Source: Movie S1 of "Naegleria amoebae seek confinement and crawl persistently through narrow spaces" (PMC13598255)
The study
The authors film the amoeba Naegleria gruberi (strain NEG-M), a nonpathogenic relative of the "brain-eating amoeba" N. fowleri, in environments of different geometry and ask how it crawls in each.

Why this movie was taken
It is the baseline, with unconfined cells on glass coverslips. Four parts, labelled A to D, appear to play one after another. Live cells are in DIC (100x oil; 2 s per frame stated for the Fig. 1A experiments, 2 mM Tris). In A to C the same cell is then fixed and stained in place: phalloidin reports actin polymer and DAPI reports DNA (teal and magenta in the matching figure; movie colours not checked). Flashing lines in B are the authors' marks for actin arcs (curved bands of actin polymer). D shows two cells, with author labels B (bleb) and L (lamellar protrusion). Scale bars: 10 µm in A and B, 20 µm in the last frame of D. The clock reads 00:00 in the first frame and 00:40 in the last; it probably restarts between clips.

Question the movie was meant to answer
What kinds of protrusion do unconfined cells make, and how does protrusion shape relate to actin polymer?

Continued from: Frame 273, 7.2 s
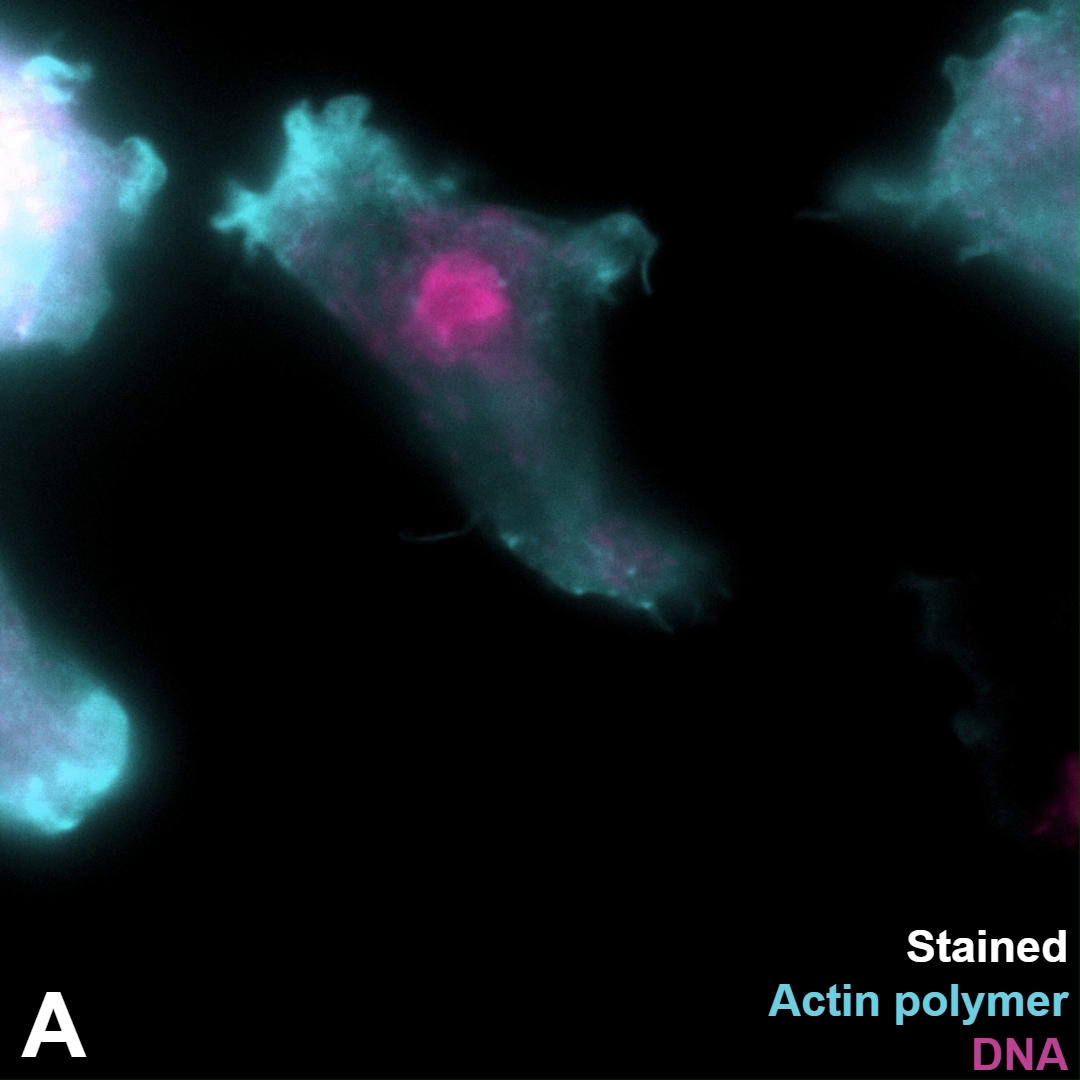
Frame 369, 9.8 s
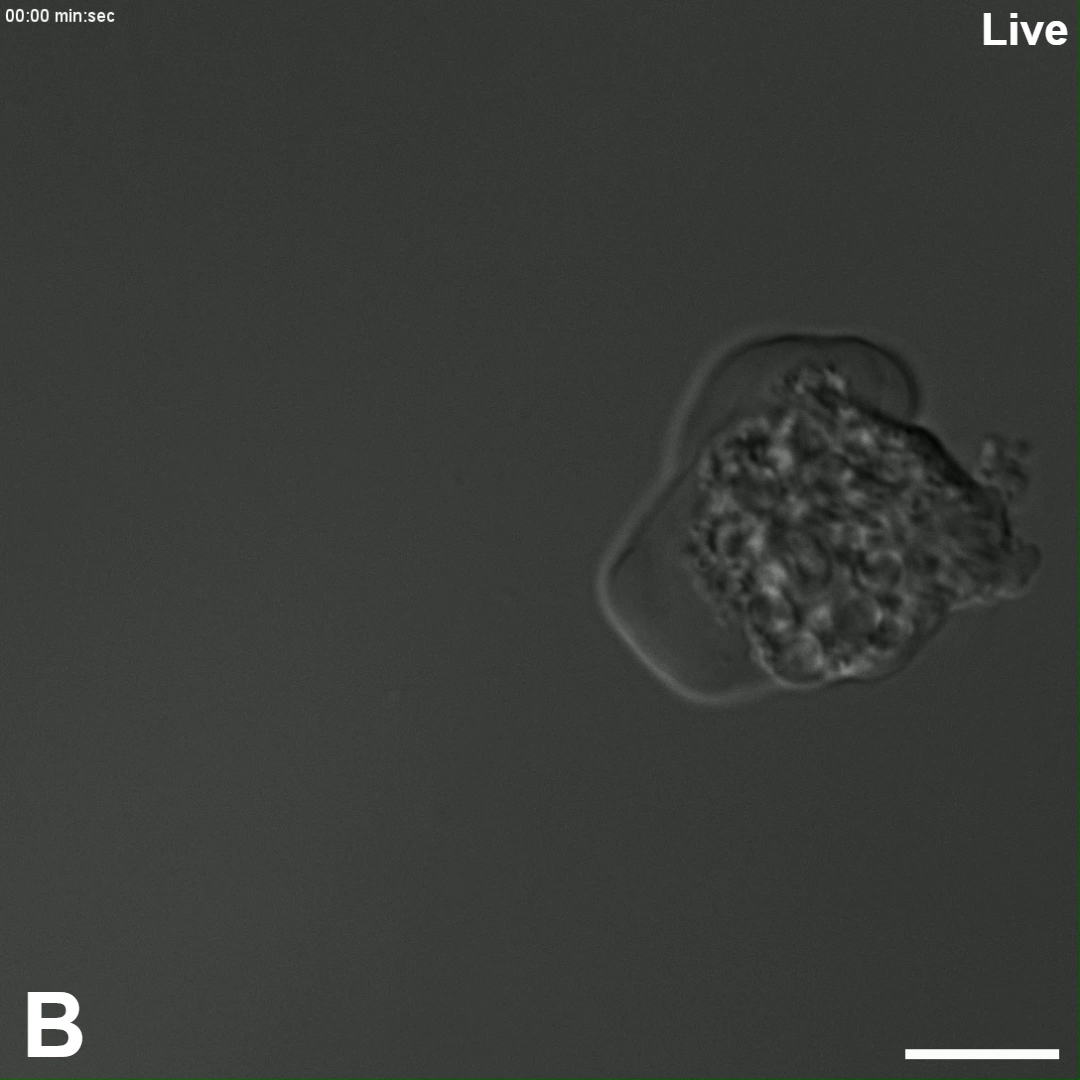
This is a new live amoeba, about 29 µm long, and it is putting out two broad, clear protrusions on adjoining sides. The previous cell's stain pattern had stayed unchanged, as expected after fixation. One protrusion here is a smooth dome about 16 µm wide; the other is more angular, with nearly straight margins. Neither is ruffled, and granules stop abruptly at their bases.

Two processes could produce this clear zone. A dense lamellar actin network could exclude organelles, or pressure could lift membrane off its cortex, leaving the old cortex behind as a barrier to granules. In other blebbing amoebae, such abandoned cortex persists briefly as an actin arc. Arcs near the granule boundary would therefore favour blebbing, but one DIC frame cannot decide.

Vacuoles crowd the thicker body. The opposite end narrows to a small clear knob, probably the rear, though direction is untested; the adjacent beads may be debris.

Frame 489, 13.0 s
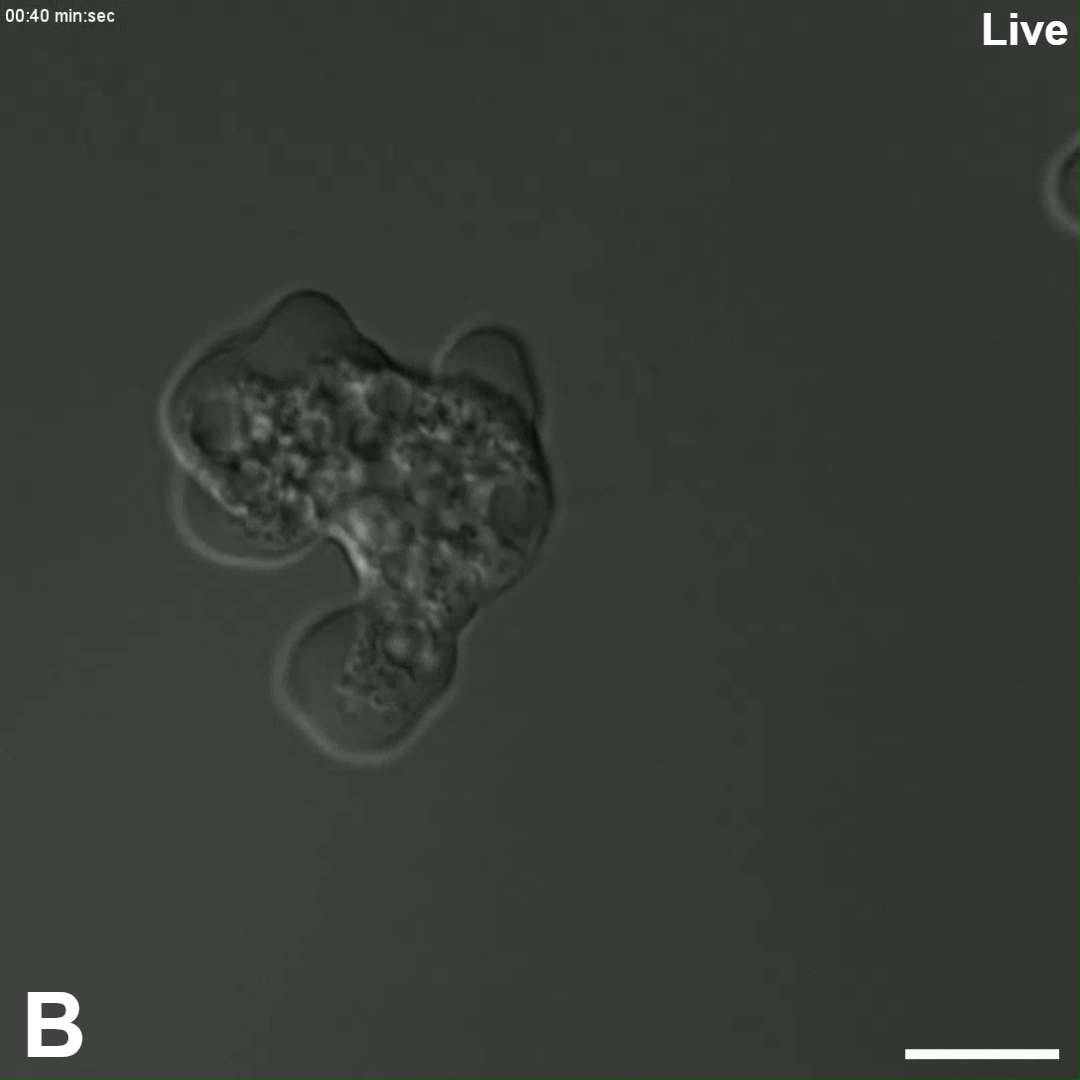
The amoeba crawls about 29 µm in 40 s (0.7 µm/s) by repeatedly producing rounded, clear lobes, then filling them with cytoplasm. This confirms the narrow end as the rear. Its knob is absorbed within about 8 s, and the beads are dragged along until at least 12 s, so they were attached.

At 8 s a thin line crosses one corner of the clear front, and by 10 s a dome stands there with a faint line across its neck, as expected if membrane had left an older edge behind. At 12 s a second, lower lobe is clear, with granules stopped at a sharp, concave boundary; by 14 s that boundary has gone and granules pour through. By 20 s they occupy the region and a fresh clear dome caps it. This becomes the next lower lobe, whose base holds granules back until about 30 s, when they begin to stream through a narrow neck. At 40 s they still do, while a dome bulges beyond a taut, straight granule margin at the front. This sequence fits pressure-driven blebbing: membrane lifts, the abandoned cortex holds granules back, then it breaks down. Smooth actin-driven lobes remain possible, since DIC cannot identify these lines as cortex.

Not every lobe wins: the small dome on the rear flank is the remnant of the upper lobe that competed for the front from 10 to 22 s. It shrinks by 24 s and then persists without granules entering, so it contributes little to travel. Compared with the first cell's broad, angular sheets, this front is rounder and more changeable, making phalloidin arcs the decisive test.

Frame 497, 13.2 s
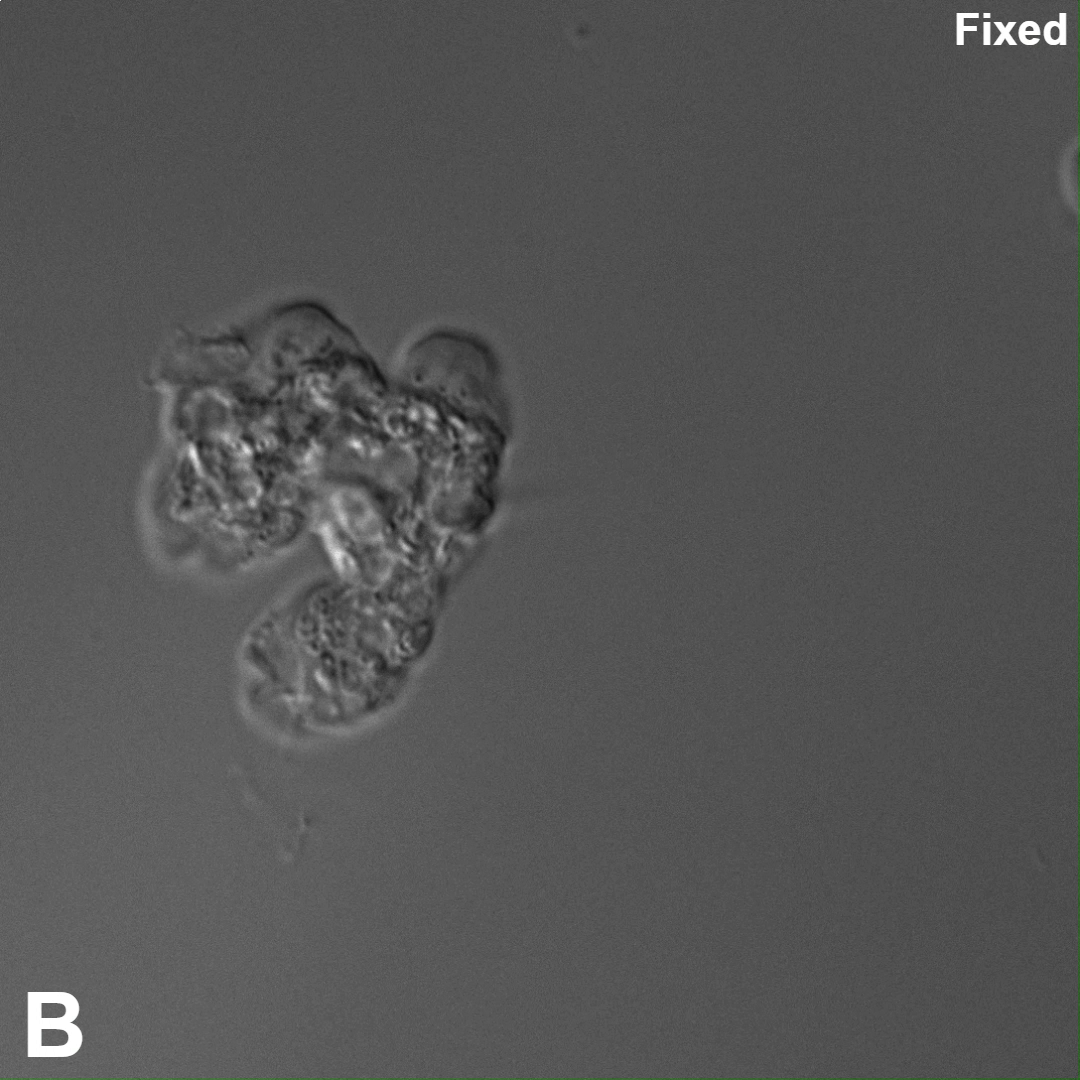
The amoeba has been fixed with its protrusions caught at different stages of filling. Granules that were entering the lower front lobe through its neck now occupy most of it, leaving a narrow clear rim. Cytoplasm probably kept flowing in before crosslinking took hold, though fixation could also have displaced granules; the unshown time between the frames prevents a rate.

The flank dome keeps its size, smooth outline and clear interior, with only a few granules near its base. Something still separates it from the granular cytoplasm, either retained cortex at the neck or an actin gel filling it. The main front has fared worse: its broad clear margin has frayed and creased. Such damage probably reflects shrinkage or loss of pressure, so creases there and in the lower lobe should not be read as actin arcs.

A thin fibre trails from the rear, probably a retraction fibre held at an adhesion. Phalloidin must now show whether polymer lies at the lobe bases, along their edges or throughout.

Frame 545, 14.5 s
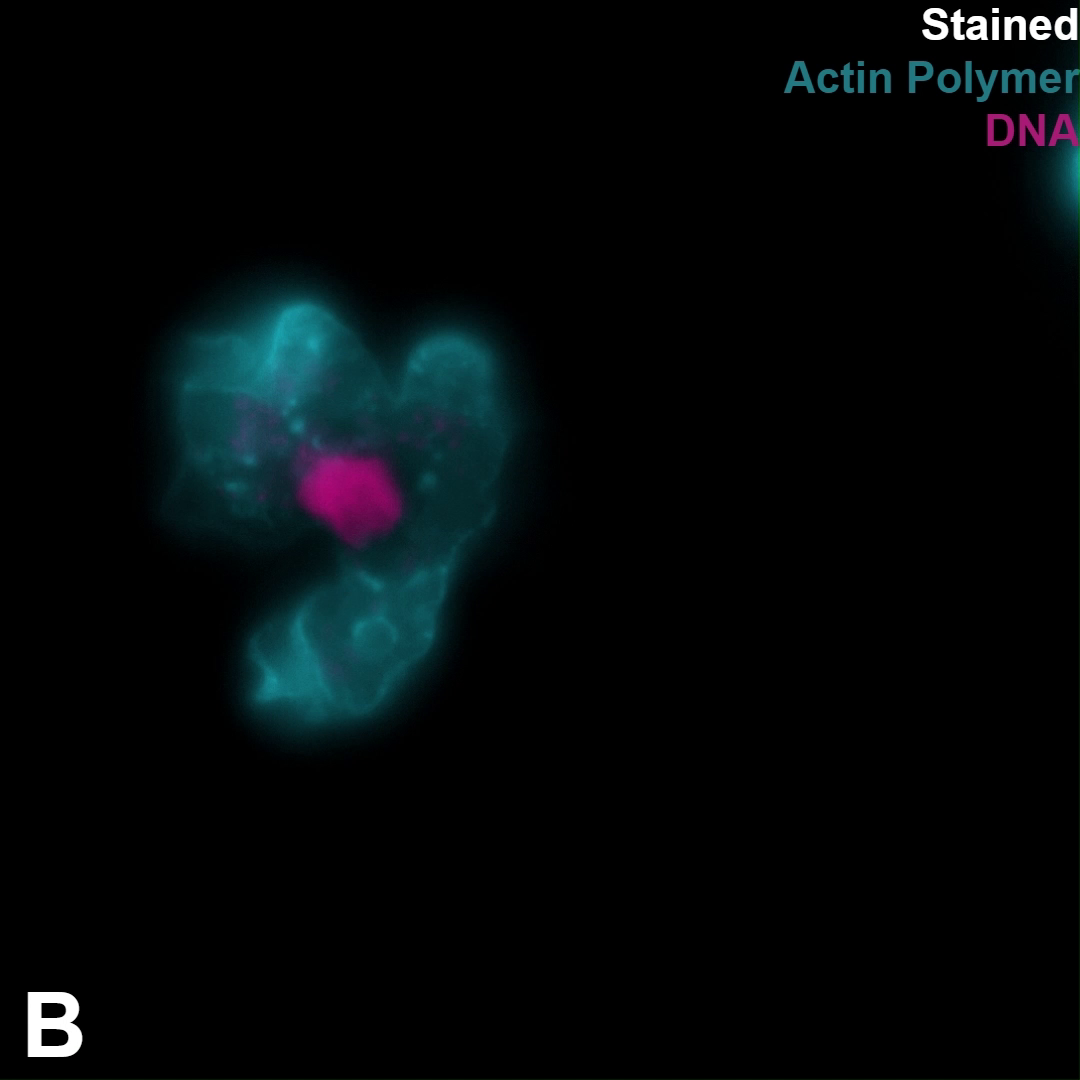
The amoeba has actin polymer where a bleb-by-bleb advance would leave it, inside protrusions as well as along their edges. In the lower lobe, phalloidin shows a curved band crossing the cytoplasm near the old granule boundary, and short bands with a gap between them at the neck where granules had been streaming in. This supports abandoned cortex that first holds granules back and then gives way, though one snapshot cannot show the order. The outermost bright strands overlap the fixation creases and may be folds.

The flank dome carries polymer throughout, brightest at its rim, with no clear arc across its base. That weakens my idea of retained cortex there. This dome had stood since about 24 s, and in Dictyostelium a bleb assembles new cortex as its old one disappears, within seconds (PMC6375592), so a rebuilt cortex and actin gel better explain its lack of granules. The frayed front also holds polymer, crossed by a line that could be an arc or a crease.

A small actin ring in the lower lobe probably coats a vesicle, perhaps a macropinosome. DAPI shows one central nucleus. The rear fibre shows no detectable phalloidin.

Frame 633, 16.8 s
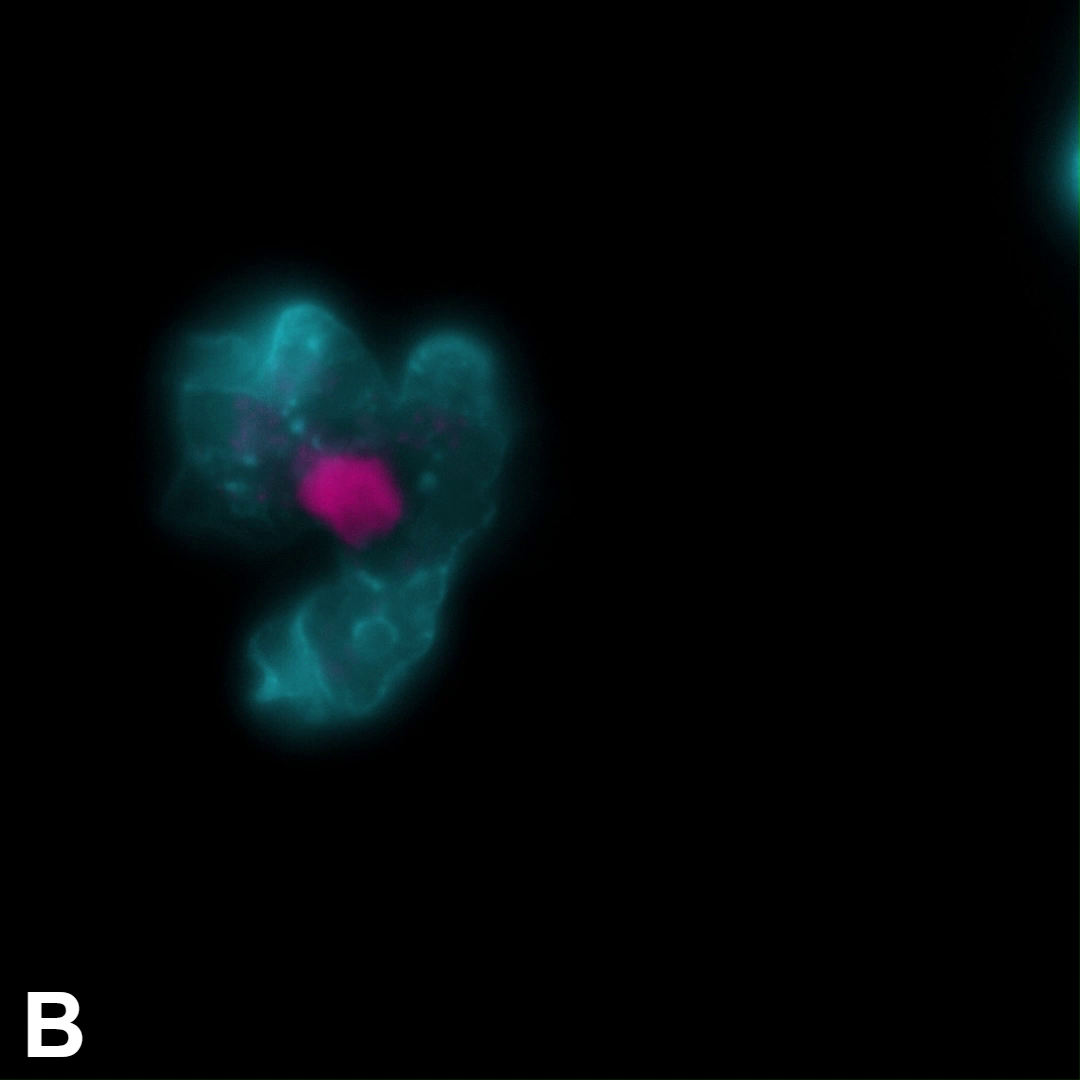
The fixed amoeba does not change, so its actin remains a snapshot of the moment fixation took hold. The authors' flashing marks identify two of its phalloidin lines as actin arcs. One is the line crossing the main front, which I had left open as arc or crease. The other is the curved band in the lower lobe, traced further round toward the lobe's outer side.

Both arcs bow outward, as an old cell edge would if membrane had moved ahead of it, which fits cortex left behind by successive blebs. At the front, the arc separates polymer-rich cytoplasm from a dimmer zone holding much of the faint, probably mitochondrial DAPI signal, consistent with a barrier to organelles. Contractile bundles or folds could look similar, and the marks are the authors' interpretation.

The flank dome's base and the short neck bands are unmarked, so my reading of the neck as a broken cortex remains a guess.

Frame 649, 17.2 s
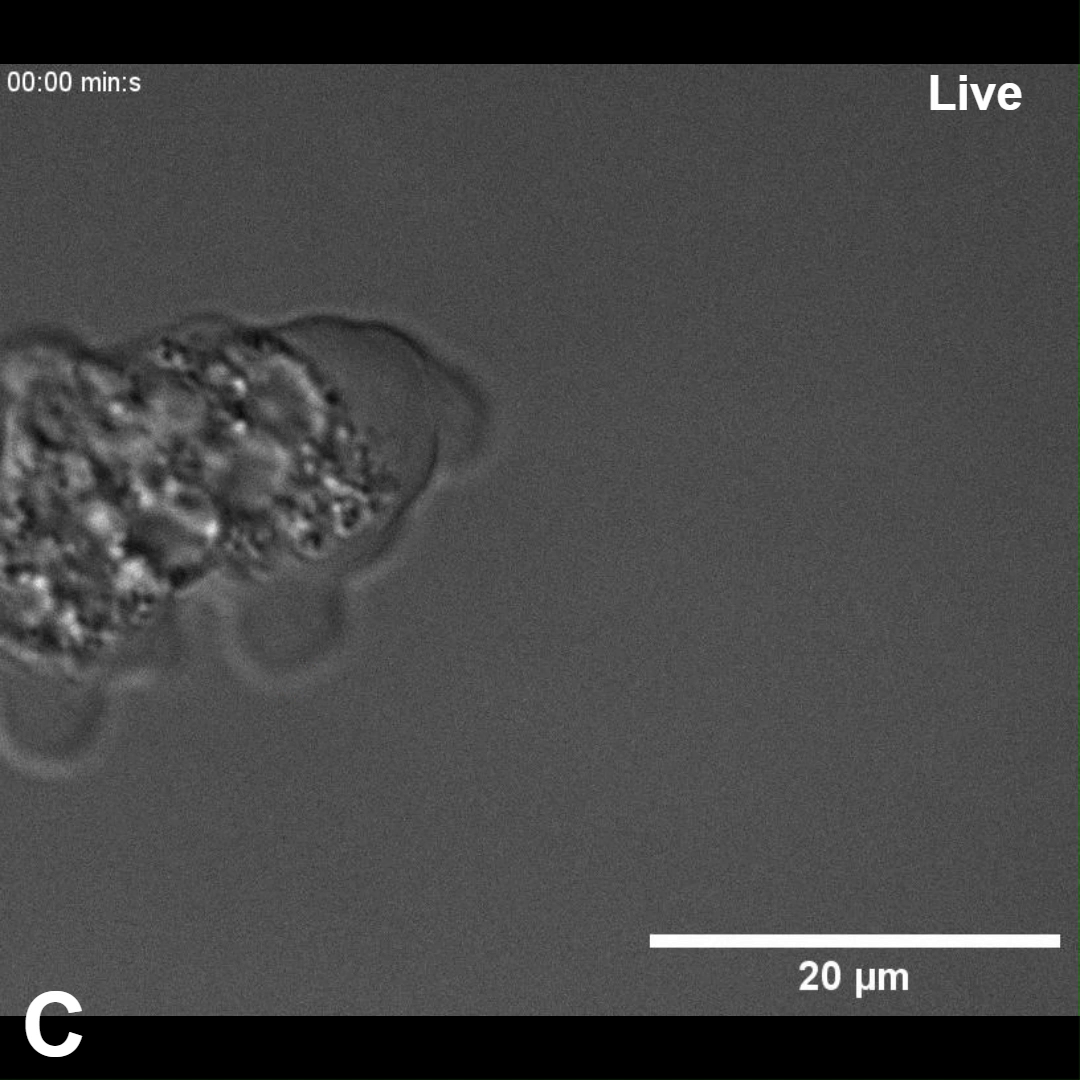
This is a third amoeba, alive and only partly in view, and it carries several clear, rounded protrusions at once. The end in view bears a smooth cap reaching up to about 5 µm beyond the granules, and two domes, each about 5 µm wide, project from one flank. All lack visible granules, so either cortex at their bases or an actin gel inside could be keeping organelles out.

The flank domes are blurred while the cap's edge is sharp, so they probably bulge above the glass. Unattached domes would give little traction, but rounding into open fluid fits pressure lifting the membrane. Beyond the cap lies another blurred lobe, about 2.5 µm deep, with the cap's thin, curved edge still visible behind it. It could be a second bleb launched from the first, leaving cortex behind, or simply an overlapping protrusion at another height.

The cap is probably the front, but one frame shows neither direction nor growth.

